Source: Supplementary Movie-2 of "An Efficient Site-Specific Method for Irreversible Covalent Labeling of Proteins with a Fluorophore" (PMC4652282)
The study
The authors add a six-amino-acid tag to E. coli mismatch repair proteins, convert the tag's cysteine to a reactive aldehyde with an enzyme in vitro, and couple a fluorescent dye to it by HIPS ligation. They then test how the labelled proteins behave.

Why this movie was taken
It is part of the single-molecule test of labelled MutS, a protein that recognises mismatched nucleotides. There are no cells: purified protein is imaged with ATP by prism-based total internal reflection fluorescence microscopy on a 17 kb lambda DNA carrying one mismatch, 6 kb from one end. Green is most likely Alexa Fluor 555 on MutS with the D835R,R840E substitutions, which eliminate interaction between MutS dimers in vitro; the colour and the order of the text suggest this, but the caption does not say so (the other labelled protein was MutS with Alexa Fluor 647). No DNA stain is mentioned. Single panel, much enlarged, so camera pixels show as blocks. Frame interval, scale and DNA orientation are not given.

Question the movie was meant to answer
How does a single labelled MutS particle behave over time on DNA containing a mismatch?

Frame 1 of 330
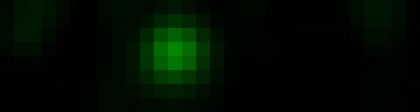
This is mismatch repair reduced to its first step: purified E. coli MutS, ATP and a 17 kb DNA with a single mispaired site. MutS works as a dimer that closes around the duplex. In other studies, it scans DNA in short-lived encounters and pauses when it meets a mismatch, where the helix kinks easily. ATP binding then converts it into a sliding clamp, which leaves the mismatch and diffuses along the DNA for minutes without needing hydrolysis to move. In cells, such clamps recruit MutL and carry the signal to distant strand-discrimination sites. The D835R,R840E substitutions, probably present here, keep dimers from pairing into tetramers, so one particle should report one dimer. The test is whether a dye-coupled MutS still binds, stays on and moves this way.

At the start, one labelled MutS particle is already present, seen as a single compact spot well above background. The spot's width reflects optical blur, far larger than the protein, so it cannot show whether one or both subunits carry dye. The DNA is unstained, so I cannot tell whether MutS sits at the mismatch, elsewhere on the duplex or on the surface. Much fainter signals at the margins may be other molecules or background. Only its movement over time can separate a stationary, mismatch-bound state from a sliding clamp.

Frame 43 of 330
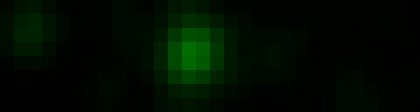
MutS is moving along the DNA, as a sliding clamp would, rather than sitting on the mismatch. The particle travels a few optical-spot widths toward one end of its track in uneven steps, then reverses and ends slightly beyond its starting point, with the long return occurring over the last few frames. Sideways it strays by less than about one camera pixel, so its motion is confined to a line, presumably the stretched duplex. A faint neighbour stays in place, which rules out stage drift, and the reversal argues against steady flow.

This back-and-forth path suggests thermal diffusion of a ring held around the DNA, with ATP bound but no fuel needed for movement. A scanning MutS also diffuses, but only briefly in other studies, so persistence will be the better test. Brightness dips and recovers without a lasting step, giving no sign of dye loss. Since the mismatch is unmarked, I cannot tell whether MutS crossed it.

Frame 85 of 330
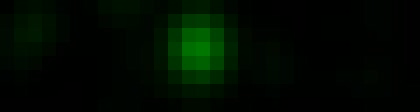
MutS stays on its track but hardly explores it now, in contrast to the long run and return before. It jitters back and forth within about two camera pixels, less than the width of its own spot, and ends close to where it began. Sideways it strays even less.

Chance lingering is not the best explanation. Its spread along the DNA stops growing within a few frames, whereas a free walk with the step size seen before would typically have carried it more than four pixels in this time. MutS is therefore probably slowed or held for a while, by the mismatch, another stretch of DNA or contact with the surface, and much of the remaining jitter would be localisation error plus DNA fluctuation. Without a marker for the mismatch I cannot choose among these; repeated pauses at this same position would favour a specific site.

Brightness flickers but shows no lasting step, so the particle remains bound and I see no evidence of dye loss.

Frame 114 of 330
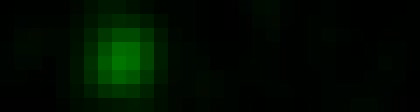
MutS has resumed long-range movement, so whatever kept it local before was temporary and it was not permanently stuck to the surface or the mismatch. It first drifts about two camera pixels one way, then reverses, passes back through its earlier position and runs on, ending roughly seven pixels from its turning point. Most of that run takes place over the last ten frames, while sideways wander stays near one pixel.

Uneven steps and another reversal are what one-dimensional diffusion of a clamp around DNA would produce. MutS passes back through the place of the lull without being caught there, so that place gains no support as a specific site. At mid-run the spot is dimmer and drawn out in the direction of travel, probably because MutS moved during the exposure.

A second, dimmer particle sits beside the track for three frames early on and then vanishes, probably MutS that touched the surface briefly and left, or lost its dye. At about the same time the faint fixed neighbour also disappears. The tracked MutS outlasts both, recovers its brightness and remains bound.

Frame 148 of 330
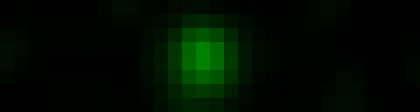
MutS again lingers locally, then breaks into a long run. For most of the interval it shifts back and forth within about two and a half camera pixels. Over the last six frames it then moves about six and a half pixels along the track, with about a pixel of sideways wander. Release so soon after the lull shows the particle was not permanently trapped.

This lull lies roughly five pixels from the previous one, so the mismatch cannot explain both. It does overlap the stretch where MutS lingered for about fifteen frames on its first outward trip, so a favoured place on DNA or surface is possible, but one return is weak evidence. As before, the spread along the DNA stops growing, which fits a partial hold better than free diffusion.

The run is not one leap: MutS takes six steps in the same direction, each roughly half to one and a half pixels. The contrast with the lull hints at switching between slow and fast motion. The spots overlap from frame to frame and keep a similar brightness, so this is very probably the same MutS throughout. Continued presence increasingly favours a sliding clamp over brief scanning.

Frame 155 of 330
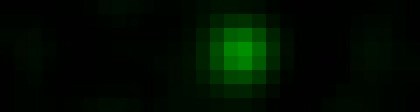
MutS keeps moving along the DNA and does not settle where its last run ended. It shifts back by less than half a camera pixel, turns, and advances in small uneven increments, finishing almost three pixels from where it began. No single-frame step exceeds about one pixel, and a short backward step interrupts the advance near its end. Sideways wander is smaller than before, around a quarter of a pixel.

This stretch alone is well within what thermal diffusion gives. Joined to the run just before it, however, MutS has covered about nine pixels in thirteen frames, which a walk with its average step size would seldom do. The earlier hint that mobility changes between slow and fast therefore stands, although one-way travel still needs no motor and the short reversals argue against one.

Brightness dips before the advance and then rises somewhat above its earlier level, giving no sign of dye loss. The near-continuous path supports one MutS remaining bound throughout. A faint signal appears briefly away from the particle, perhaps free MutS near the surface, without affecting it.

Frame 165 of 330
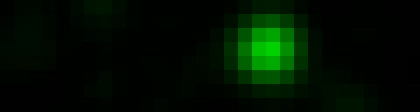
MutS has lost the mainly one-way character of its last stretch and is again stepping both ways along the DNA, as a freely diffusing clamp should. It edges forward by about one camera pixel, falls back about one and a half in two steps to slightly behind its start, then returns and advances, ending roughly two pixels ahead. Sideways jitter is only about a tenth of a pixel, a third of what it was earlier. These reversals argue against directed travel.

MutS is brightest at the last position, and its brightening follows its advance along the DNA. Brighter light together with less sideways swing suggests that it is nearing a stretch of DNA held close to the surface, where the evanescent field is stronger, perhaps an attached end of the molecule. A second labelled MutS within the same blurred spot is possible, but would need a rise that stays when MutS moves away. There is no loss of signal, so MutS appears to remain bound, still without a fixed stopping place.

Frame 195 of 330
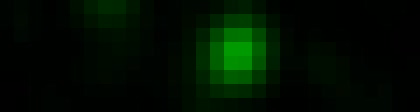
MutS lingers again, then diffuses back the way it came. Through the first two-thirds of the interval it stays within about one and a half camera pixels, touching nearly the same forward limit several times and turning back each time; over the last ten frames it retreats about two and a half pixels and ends behind its starting position. Sideways it hardly strays. This looks less like capture at a site than like a clamp meeting a barrier, probably the surface-attached end of the DNA, although a bound obstacle cannot be excluded. In a similar later assay both DNA ends are tethered to the surface [PMC9530208], which would keep a ring from sliding off.

MutS is brightest near the limit and drops by about a third as it leaves, as expected if the DNA rises away from the surface beyond its anchor. This fits better than dye loss or departure of a second MutS.

A second particle stays well to one side of the track for three frames and then disappears, probably MutS briefly at the surface. The tracked MutS shows no lasting change and remains on the DNA.

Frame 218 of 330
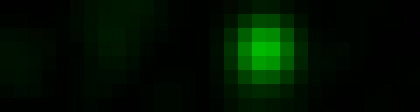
MutS keeps diffusing as a clamp would, with only a short rest. It edges forward less than one camera pixel, falls back about two, advances about three and rests there for five frames, then retreats roughly two and a half and advances three again within two frames. All this stays within a stretch of a little over three pixels and leaves it two ahead of its start, with sideways wander under half a pixel. It passes its starting position more than once without stopping there, so that place shows no sign of being a binding site.

The fall in brightness seen before does not last: MutS shines brighter than before the drop when it moves forward, which argues against permanent loss of a dye or of a second MutS. Its two dimmest moments are its two farthest retreats and its brightest lie near its farthest advance. Brightness thus largely reports where MutS is along a DNA whose height above the surface changes. At one of the dim moments the spot is also broader, so movement during the exposure adds to the effect.

MutS stays bound, further favouring a clamp over brief scanning.

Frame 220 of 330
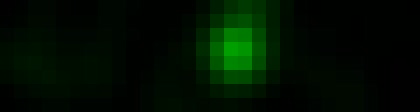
MutS is still diffusing along the DNA, and these consecutive frames show it stepping about one and a half camera pixels and then only about half a pixel more in the same direction. Sideways it strays by no more than a few tenths of a pixel. Unequal steps on successive frames are expected of a sliding clamp driven by thermal motion, and two in one direction give no evidence of directed travel. The spots overlap from frame to frame, so this is almost certainly one particle moving without a gap, rather than one MutS leaving and another arriving.

With the larger step the spot broadens along the DNA and its peak falls, while its total light stays roughly the same, which supports motion during the exposure as the cause. Afterwards it is compact again but slightly dimmer, within its earlier fluctuations, so I see no sign of dye loss. No pause at a mismatch is evident over so short a time.

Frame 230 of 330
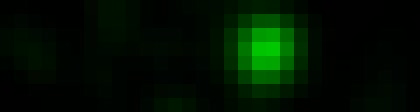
MutS first wavers in place, then moves on along the DNA, still behaving as a diffusing clamp. It edges forward about half a camera pixel, slips back to its starting position, and over the last five frames advances about two pixels. Sideways it strays by about half a pixel at most. The brief hesitation followed by small, unequal steps fits a random walk and is too short to suggest a hold at the mismatch.

MutS dims slightly while hardly moving and then becomes brightest as it advances toward the place where it was bright before. Movement during the exposure cannot explain this, since the spot does not broaden at its dimmest. Most of the rise fits DNA that lies closer to the surface farther along, with height fluctuation or dye behaviour adding the smaller changes seen without movement. A second labelled MutS merging into the spot is unlikely, because no separate particle is seen approaching and the brightness matches earlier visits to this stretch. MutS remains bound, with no permanent dye loss.

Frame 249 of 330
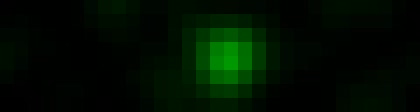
MutS meets the same forward limit as before and then slides back through the stretch of DNA it has just occupied. It advances nearly one camera pixel, stays within a fifth of a pixel for seven frames, falls back about one and a half pixels, returns to exactly the same limit, and then retreats, ending almost three pixels behind its start. Sideways it strays little until the final retreat. Turning repeatedly at one place without passing it suggests a barrier, probably the anchored end of the DNA. A sticky site there is possible, but would not explain why MutS never goes beyond it.

MutS is brightest and most compact at the limit, dims by about a third on its first departure, recovers on its return and dims again as it retreats. Brightness follows place, which argues against a second labelled MutS having joined it and against dye loss.

Late in the interval a separate particle, about half as bright, appears beside the track for three frames and vanishes. MutS continues its retreat and remains bound, so no lasting contact is evident.

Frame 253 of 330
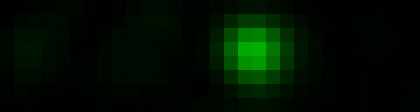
MutS keeps diffusing on the DNA, reversing within consecutive frames as a clamp moved by thermal collisions should. It shifts about one camera pixel one way, turns and recovers roughly half a pixel, then jumps about two pixels before almost stopping, nearly two pixels beyond its start. Sideways it strays by about half a pixel. Each spot overlaps the next, so this is very probably one MutS throughout. The near standstill lasts a single step, too short to suggest capture at the mismatch.

The dimming left open at the end of the last interval deepens for one frame and then reverses, with MutS finishing brighter than it began, so permanent dye loss is unlikely. At its dimmest MutS is no broader, which favours a change in height above the surface or dye fluctuation. Just before the jump the spot broadens along the DNA, so there movement during the exposure probably spreads the light.

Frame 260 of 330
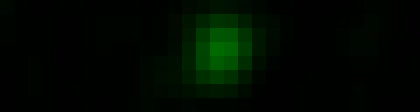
MutS slows briefly and then slides on along the DNA, as a diffusing clamp would. It first barely moves, then shifts about one camera pixel over three frames, recovers part of that, and over the last two frames moves on by somewhat under one pixel and then one more, ending a little over two pixels from its start. In between it wavers within about three-quarters of a pixel. Sideways it hardly strays. Such a short slowing followed by escape is common in a random walk, so it does not identify the mismatch, although a momentary hold remains possible.

MutS brightens once, then dims, with a plateau while it wavers, ending at roughly half its brightest level. Its retreat from the bright stretch of DNA accounts for much of this. The first drop is larger than so small a shift would give and the spot does not clearly broaden, so height fluctuation or dye behaviour probably contributes. Loss of one of several dyes is possible, but earlier dips recovered. MutS remains bound.

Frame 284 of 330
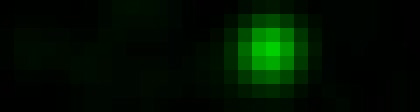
MutS keeps stepping back and forth around one stretch of DNA, then breaks away. Over the first twenty frames it wanders across more than three camera pixels and returns near its start each time, with single-frame steps as large as elsewhere in the movie; four frames later it is more than three pixels further on. Sideways it strays by under a pixel. Steps this large argue against MutS being held at the mismatch or on the surface. Repeated returns to one region are expected at times of a diffusing clamp, and a gentle slowing cannot be excluded.

Just before the breakaway a second patch of light, about as strong as MutS itself, overlaps the tracked spot for one frame on the side away from its coming movement, and is gone on the next. It is probably another MutS passing near the surface; touching is not shown, and the breakaway may simply coincide with it.

MutS is rather dim while it stays in this region and roughly doubles in brightness as it moves forward, again shining most where it did before. The preceding dimming was therefore not permanent dye loss, and MutS stays bound.

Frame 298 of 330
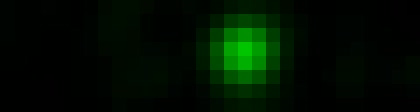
MutS does not settle where its last jump ended. It steps back and forth by about one camera pixel along the DNA, touching its familiar forward limit and turning back from it more than once, then leaves over the last five frames and finishes almost two pixels from its start. Sideways it mostly strays by only a few tenths of a pixel. Such rebounding is what a diffusing clamp would do beside a barrier, probably the anchored DNA end, and the final departure shows MutS was not fixed there. Along-axis motion of the DNA itself could add to the jitter.

MutS is brighter at the limit and dimmer each time it backs away, as at earlier visits. A small brightening on the last frame, when it is farther back, is within the usual scatter. Position along a DNA that rises from the surface therefore accounts for most of the change, with height fluctuation or dye behaviour adding the rest. A faint off-track signal appears once and is gone at the next frame, perhaps free MutS. The tracked particle remains bound, with no lasting dye loss.

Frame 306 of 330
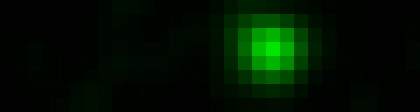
MutS keeps diffusing along the DNA, covering a little over two camera pixels by short, unequal steps in both directions, as expected of a clamp moved by thermal collisions. It first slips back about half a pixel, advances a little over one and rests for a frame, then returns to where it began. From there it moves about one and a half pixels within two frames and half a pixel more on the next, with almost no sideways wander after the opening steps. Returning to its starting position did not hold it, so nothing there suggests stable capture at a mismatch.

MutS dims twice and recovers both times, ending brightest as it nears the forward limit, so permanent dye loss remains unlikely. At the first dip the spot is broader along the DNA, so movement during the exposure may contribute. The second dip occurs at almost the same position as the brighter start, so brightness does not depend on place alone: height fluctuation of the DNA or dye behaviour adds to the general brightening toward the limit. MutS remains bound.

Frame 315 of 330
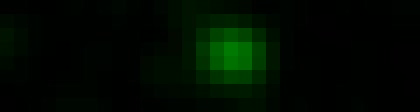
MutS touches its forward limit once more and then drifts back along the DNA in small, unequal steps, still moving as a diffusing clamp. It advances less than half a camera pixel, turns, moves about two pixels over five frames, recovers about half a pixel on the next frame, and moves on again to end nearly three pixels from its start. Sideways it strays by less than half a pixel. The brief reversals within a mostly one-way path fit a random walk turned back at a barrier, and MutS pauses nowhere long enough to suggest capture at the mismatch.

MutS dims in step with its retreat, levels off when it pauses, and ends at roughly half its peak. The spot broadens only slightly at its dimmest, so movement during the exposure is not the main cause. Earlier retreats from this place dimmed in the same way, which best fits DNA rising from the surface away from an anchored end. Dye loss could look similar for the last drop, but need not be invoked. MutS remains bound.

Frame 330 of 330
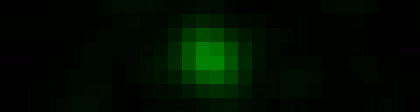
MutS ends the movie still diffusing along the DNA, reversing repeatedly as a sliding clamp would. It moves almost three camera pixels one way, swings back about four within three frames, wavers, and then retreats about three over four frames. A small final reversal leaves it about one and a half pixels from its start. Sideways it strays by under a pixel, more than during its visits to the forward limit.

MutS brightens well above its starting level on the forward swing and dims again on the retreat, so the preceding drop was not permanent dye loss and brightness again follows place. Early on, the spot has a faint extension along the DNA, probably from movement during the exposure, although a second molecule nearby is possible.

Across the movie, persistent one-dimensional movement, lulls at differing places and repeated turning at one forward limit best fit one dye-coupled MutS clamp retained on DNA and turned back at a barrier, probably the anchored end. Its loading, ATP dependence and origin at the mismatch are not shown, and without a frame interval its lifetime cannot be given; the movie ends before it dissociates.

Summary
MutS is a mismatch-recognition dimer that, in other studies, pauses at a mispair, binds ATP and becomes a ring-like clamp that diffuses randomly along DNA [PMC6876574]. Here one labelled particle is present at frame 1 and still present at frame 330. By frame 43 it had travelled about seven camera pixels one way and returned. It stayed within about two pixels to frame 85, ran about seven pixels by frame 114, lingered again until frame 142, then travelled nine pixels by frame 155. From then on it moved both ways within about six pixels, repeatedly reaching the same forward limit (frames 167, 184, 231–237, 241, 293 and 307) and turning back. Near this limit it was about twice as bright as early in the movie and its sideways jitter was least. Elsewhere sideways wander was usually under a pixel, so movement followed one line, presumably the stretched DNA. Frame numbers are the only times available.

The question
Partly answered. MutS moves back and forth along one axis, lingers at differing places and shows no lasting capture or visible loss. This best fits a diffusing clamp retained on DNA. Reversals throughout argue against flow or directed travel, and the frame-to-frame path is continuous, supporting one particle. The shared turning point is probably the surface-attached DNA end, which would keep the ring from sliding off. In the companion movie a labelled particle likewise turns at two limits, brighter and steadier at both. The movie does not show loading at the mismatch, ATP dependence or dissociation. With DNA and mismatch unmarked and no frame interval or scale, it cannot show mismatch recognition, lifetime or diffusion coefficient.

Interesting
1. MutS alternates between lulls (frames 43–92 and 113–142) and long runs (frames 35–43, 104–118 and 142–155). A single random walk with constant step size rarely gives both, so mobility probably changes, perhaps through brief holds by DNA or surface. Confidence is moderate, from one particle. The two lulls lie five pixels apart, so the mismatch cannot explain both. Compare many tracks with simulated diffusion, mark the mismatch, and use mismatch-free DNA.

2. After frame 155, MutS brightness mostly follows its place on the DNA, rising toward the forward limit as sideways jitter falls. The pattern is clear; the likely cause is DNA rising from an anchored end through the evanescent field. Smaller changes in place, as at frame 303, need DNA fluctuation or dye behaviour. Stain the DNA afterwards to locate its ends, and vary DNA tension.

3. Separate particles appear beside the track for about three frames each (93–95, 170–172 and 244–246), and one overlaps MutS for a single frame (281). None joins or displaces it. This is expected if dimer contacts are blocked, but confidence is low because contact is not shown. Add MutS in a second colour and compare tetramer-competent protein.

